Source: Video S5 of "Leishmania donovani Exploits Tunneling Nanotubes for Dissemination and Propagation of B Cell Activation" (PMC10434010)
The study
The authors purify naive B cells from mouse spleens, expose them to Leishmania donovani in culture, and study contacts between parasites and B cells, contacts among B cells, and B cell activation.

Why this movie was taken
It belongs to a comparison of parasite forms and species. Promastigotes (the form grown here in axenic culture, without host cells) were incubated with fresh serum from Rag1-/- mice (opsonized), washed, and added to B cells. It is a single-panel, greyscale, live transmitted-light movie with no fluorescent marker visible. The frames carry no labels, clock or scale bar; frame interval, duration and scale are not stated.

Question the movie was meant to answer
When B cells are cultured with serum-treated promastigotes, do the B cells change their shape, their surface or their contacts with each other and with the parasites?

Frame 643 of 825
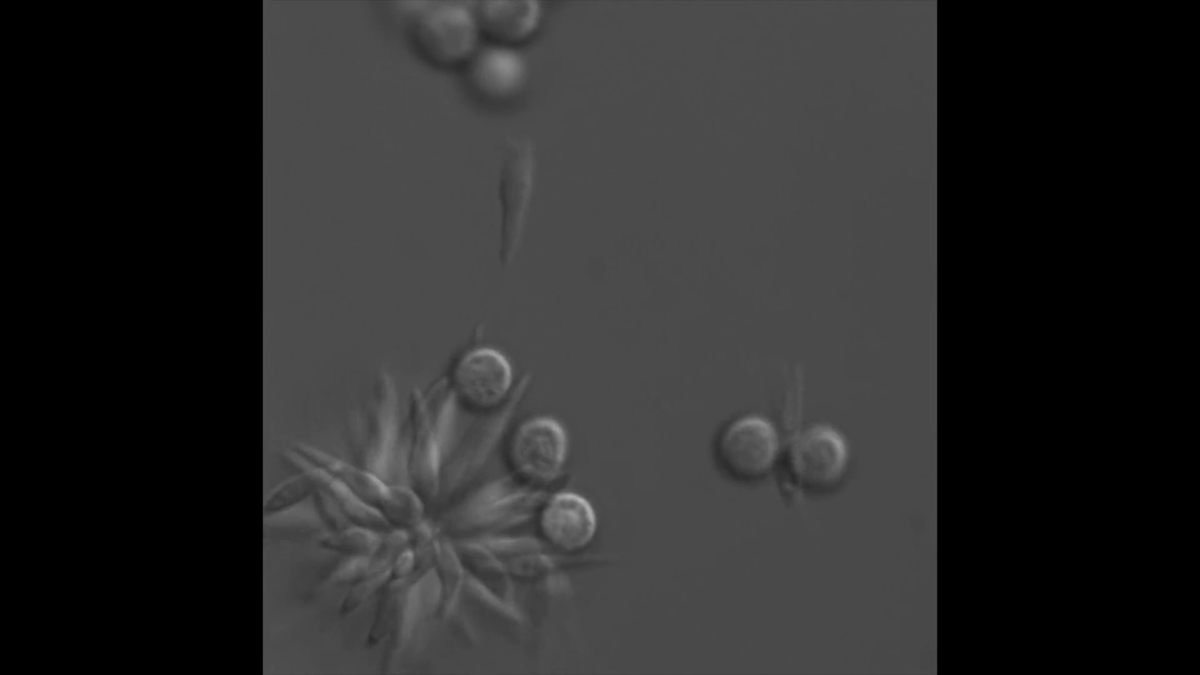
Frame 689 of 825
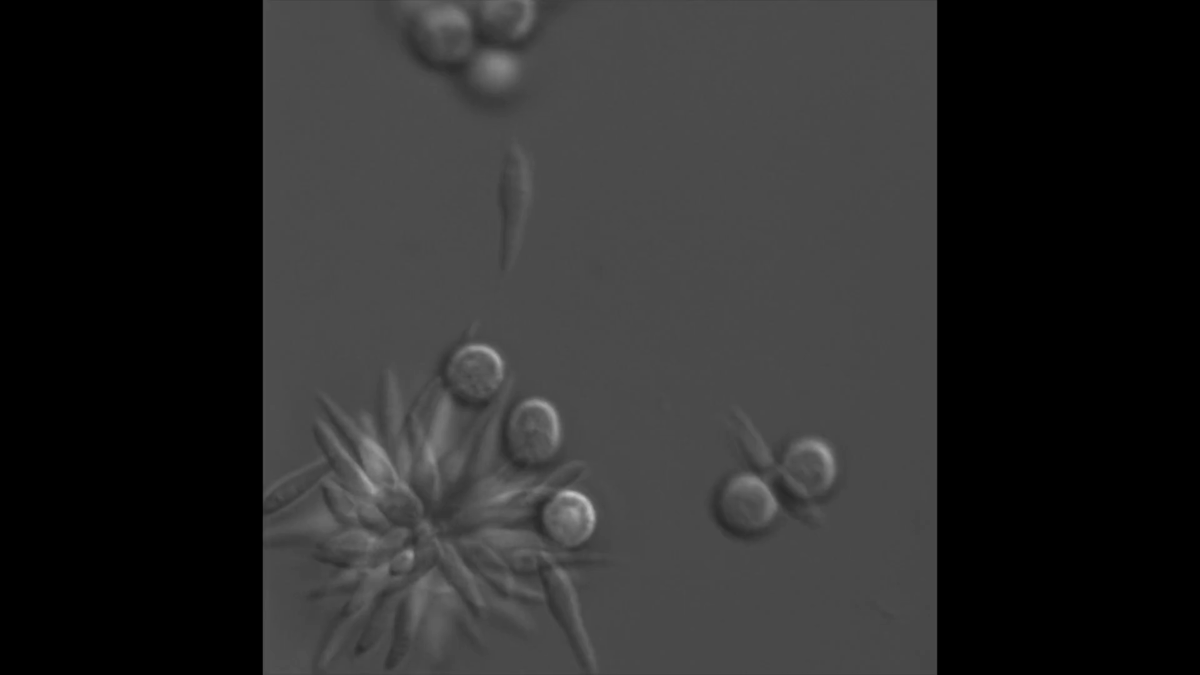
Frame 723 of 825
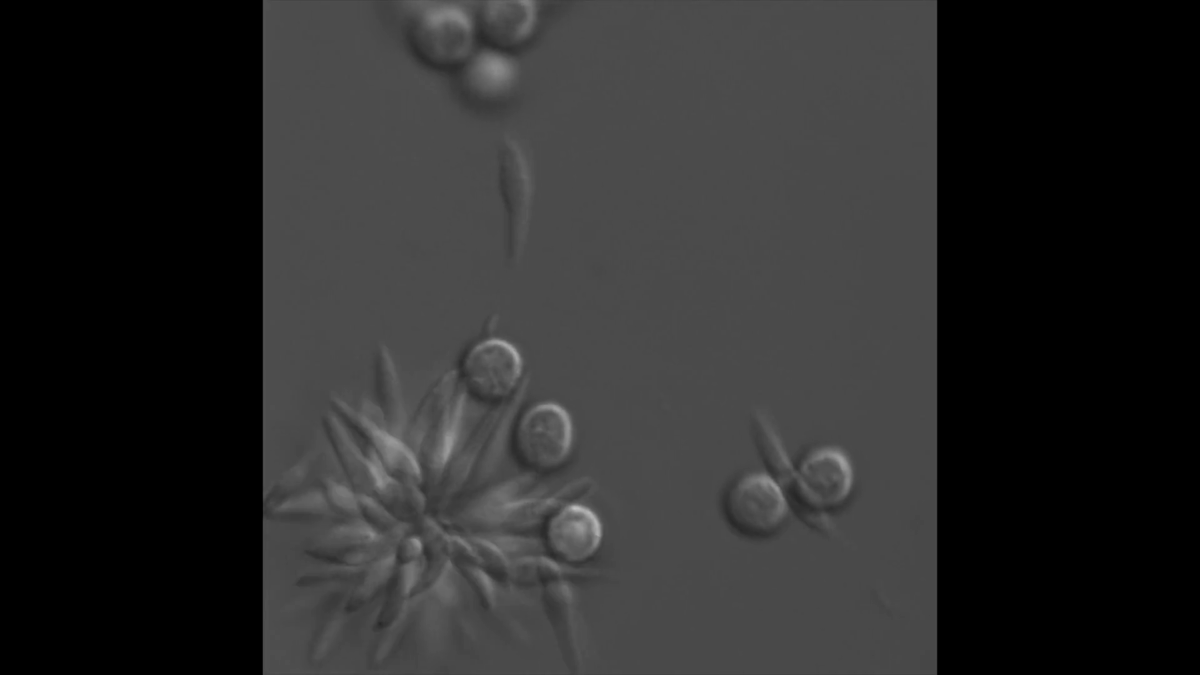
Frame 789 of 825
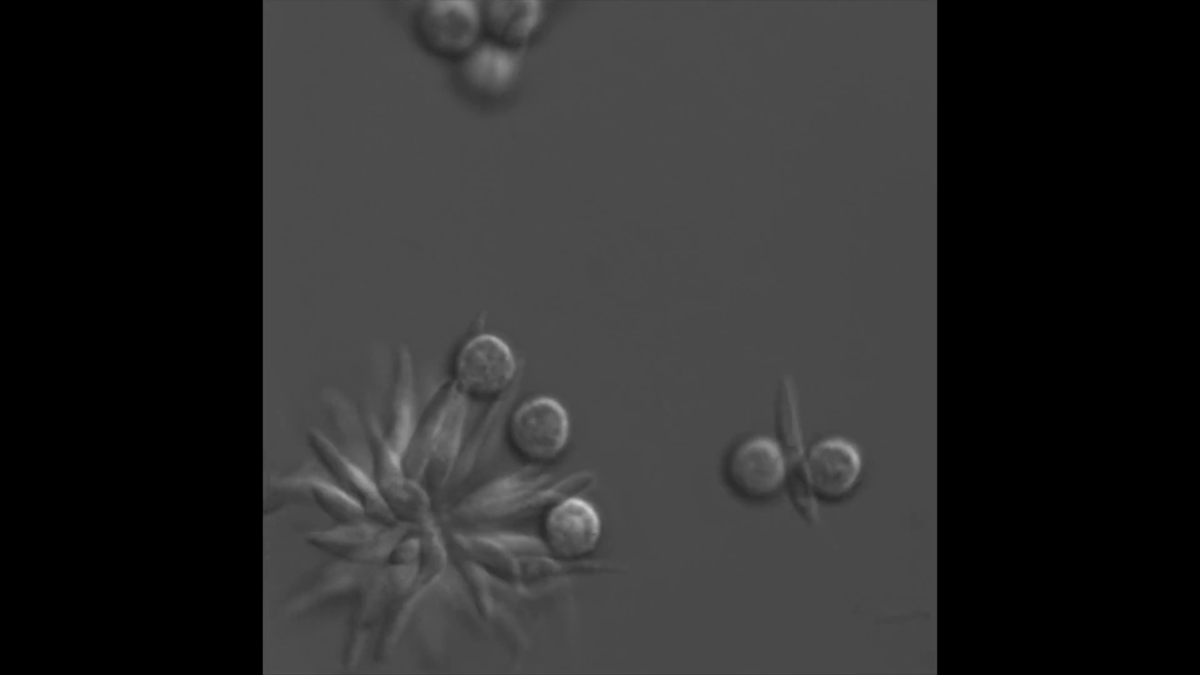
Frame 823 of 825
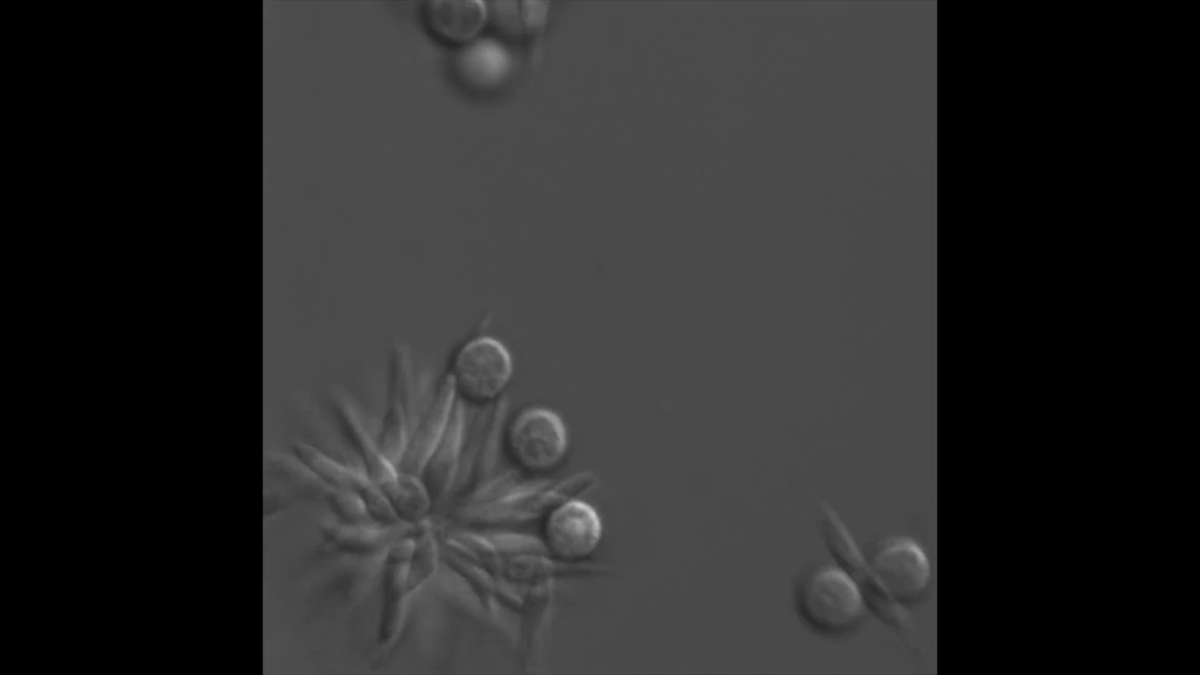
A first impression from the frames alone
A living promastigote apparently tows two attached B cells. Seen: the trio keeps its spacing and darts almost two B cell diameters roughly along the parasite's long axis, with its shorter projecting end leading, while the rosette and cluster barely move. Established: Leishmania promastigotes normally swim flagellum first. Inference: the parasite's own motor pulls two B cells, and both adhesions survive the load. Parasites that bind B cells could therefore act as carriers and bring them to other cells. Flow remains possible because the rosette and cluster may be better anchored.

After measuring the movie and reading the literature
A parasite seems to drag attached B cells
A serum-coated Leishmania promastigote held between two B cells darted about two cell widths with both still attached, its thread-bearing end leading, and a parasite-bearing clump in a second movie also moved past nearly still B cells, so the parasite's own swimming probably carried them, although this was not tested with immobilised parasites.

Leishmania promastigotes swim with one flagellum, normally in front. Does a promastigote wedged between two B cells pull them? The deciding tests, immobilised parasites and tracer beads, are not available, so the cause remains an inference.

The displacement is real, in one trio and one full-size dart. Between frames 809 and 825 the left B cell moves 128 px, about two cell diameters, mostly in two steps of 64 and 43 px; the median step is 2.5 px. Spacing stays at 72-76 px until a cell meets the image edge. Frame differences over the rosette are ordinary and an intermediate blended position exists, so it is not a splice. Rosette B cells shift at most 4 px.

Direction favours the parasite. All 5 of 5 steps of 15 px or more point toward its short end, but they form only three episodes, one starting from a defocused frame. Smaller steps show no such preference, two of 10-13 px go the opposite way, and most of the summed movement is sideways, together with about 260 degrees of turning. Thus only the large steps follow the axis. A thin bending thread leads the short end from about frame 673 and looks continuous with it during the dart. It resembles a flagellum; no marker proves it. Published swimming and turning beats of Leishmania (PMC7595685) could explain both movements.

The main doubt was flow. This movie has no free tracer, but Video S4, same treatment, contains free B cells. In one event there, a clump with a parasite moves 101 px toward a filament ahead of it, while five far free cells move 3-6 px and three near the path 9-17 px. Flow across the whole field cannot do this; local flow near the clump is not excluded. Video S2 cannot serve as a negative control, and three other opened movies were not examined.

A stuck thread that reels the trio in remains possible, about 10%, because a mark near its end hardly moves. I put towing by the parasite's motor at about 80%.

The paper uses these movies for clustering and tube-like protrusions; the passages read, Fig. 2, Fig. S2b and the supplement text do not mention transport. Opsonized promastigotes binding B cells is known (PMC2903471), and trypanosomes anchored to blood cells are too (PMC6759355). What is left as new is a live view of a promastigote moving with two attached B cells. It is the expected outcome of motility plus adhesion, and a role in clustering or spread is untested.

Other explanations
1. Reeling in along a thread stuck outside the field (adhered flagellar tip, other parasite, membrane tube): about 0.10. For: the thread lies on the path and a mark near (905,655) stays about in place from 805 to 825. Against: the thread bends and changes direction between 679 and 801 like a free flagellum.
2. Local flow or stage jerk: about 0.07. For: rosette and upper cluster may be anchored; no free particle beside the trio; much of the earlier movement is sideways drift. Against: rosette cells shift 4 px or less, direction fits the parasite axis, and S4 far free cells move 3-6 px while a clump moves 101 px. The 9-23 px movement of near S4 cells could be drag, contact or local flow.
3. B cell crawling or protrusions: about 0.02. Cells stay round and move together abruptly.
4. Editing or duplicated-frame artefact: about 0.01. Rosette differences are ordinary and an intermediate position exists at 821.

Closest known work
Nearest: PMC2903471 (opened). Same: serum-opsonized Leishmania promastigotes bind B cells (about 17% of CD19+ cells) and adhere to erythrocytes, which ferry them to leukocytes. Differs: endpoint assays without motion, the host cell is the carrier, and motile slender parasites are reported as rare after 3% serum or more.
PMC7595685 (opened): swimming and turning beats of the single Leishmania flagellum; no host-cell load.
PMC6759355 (opened): Trypanosoma carassii anchored to red cells or leukocytes with a free flagellum; other genus, attached by the posterior end; the passages read do not report towing.
PMC4180810 and PMC8238501 (abstracts only): propulsion force of T. brucei; unloaded L. mexicana swimming.
PMC10434010 (source, opened): towing not mentioned in the passages read.
Left as new: a live view of an opsonized promastigote moving with two attached B cells, flagellar end first.

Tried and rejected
Trio centroid from a texture mask jumped at the image border and was replaced by two-cell template tracking. The idea that all movement follows the parasite axis was rejected: 44% of all steps and 59% of steps of 10 px or more have a short-end component. The lower-right thread was considered as passive debris; rejected because it bends and lines up with the parasite tip, though its identity as flagellum is not proven. S2 as negative control was unusable. The S4 centroid is unreliable at 663 and 669, where the segmented area changes; 651 and 661 have similar areas and were used. Not run: step statistics for all free B cells over the whole of S4, and a search for darts in the three unexamined movies. Speed and drag force were not computed because scale and interval are unstated. Eight literature searches gave no report of Leishmania towing host cells, within open-access titles and abstracts.

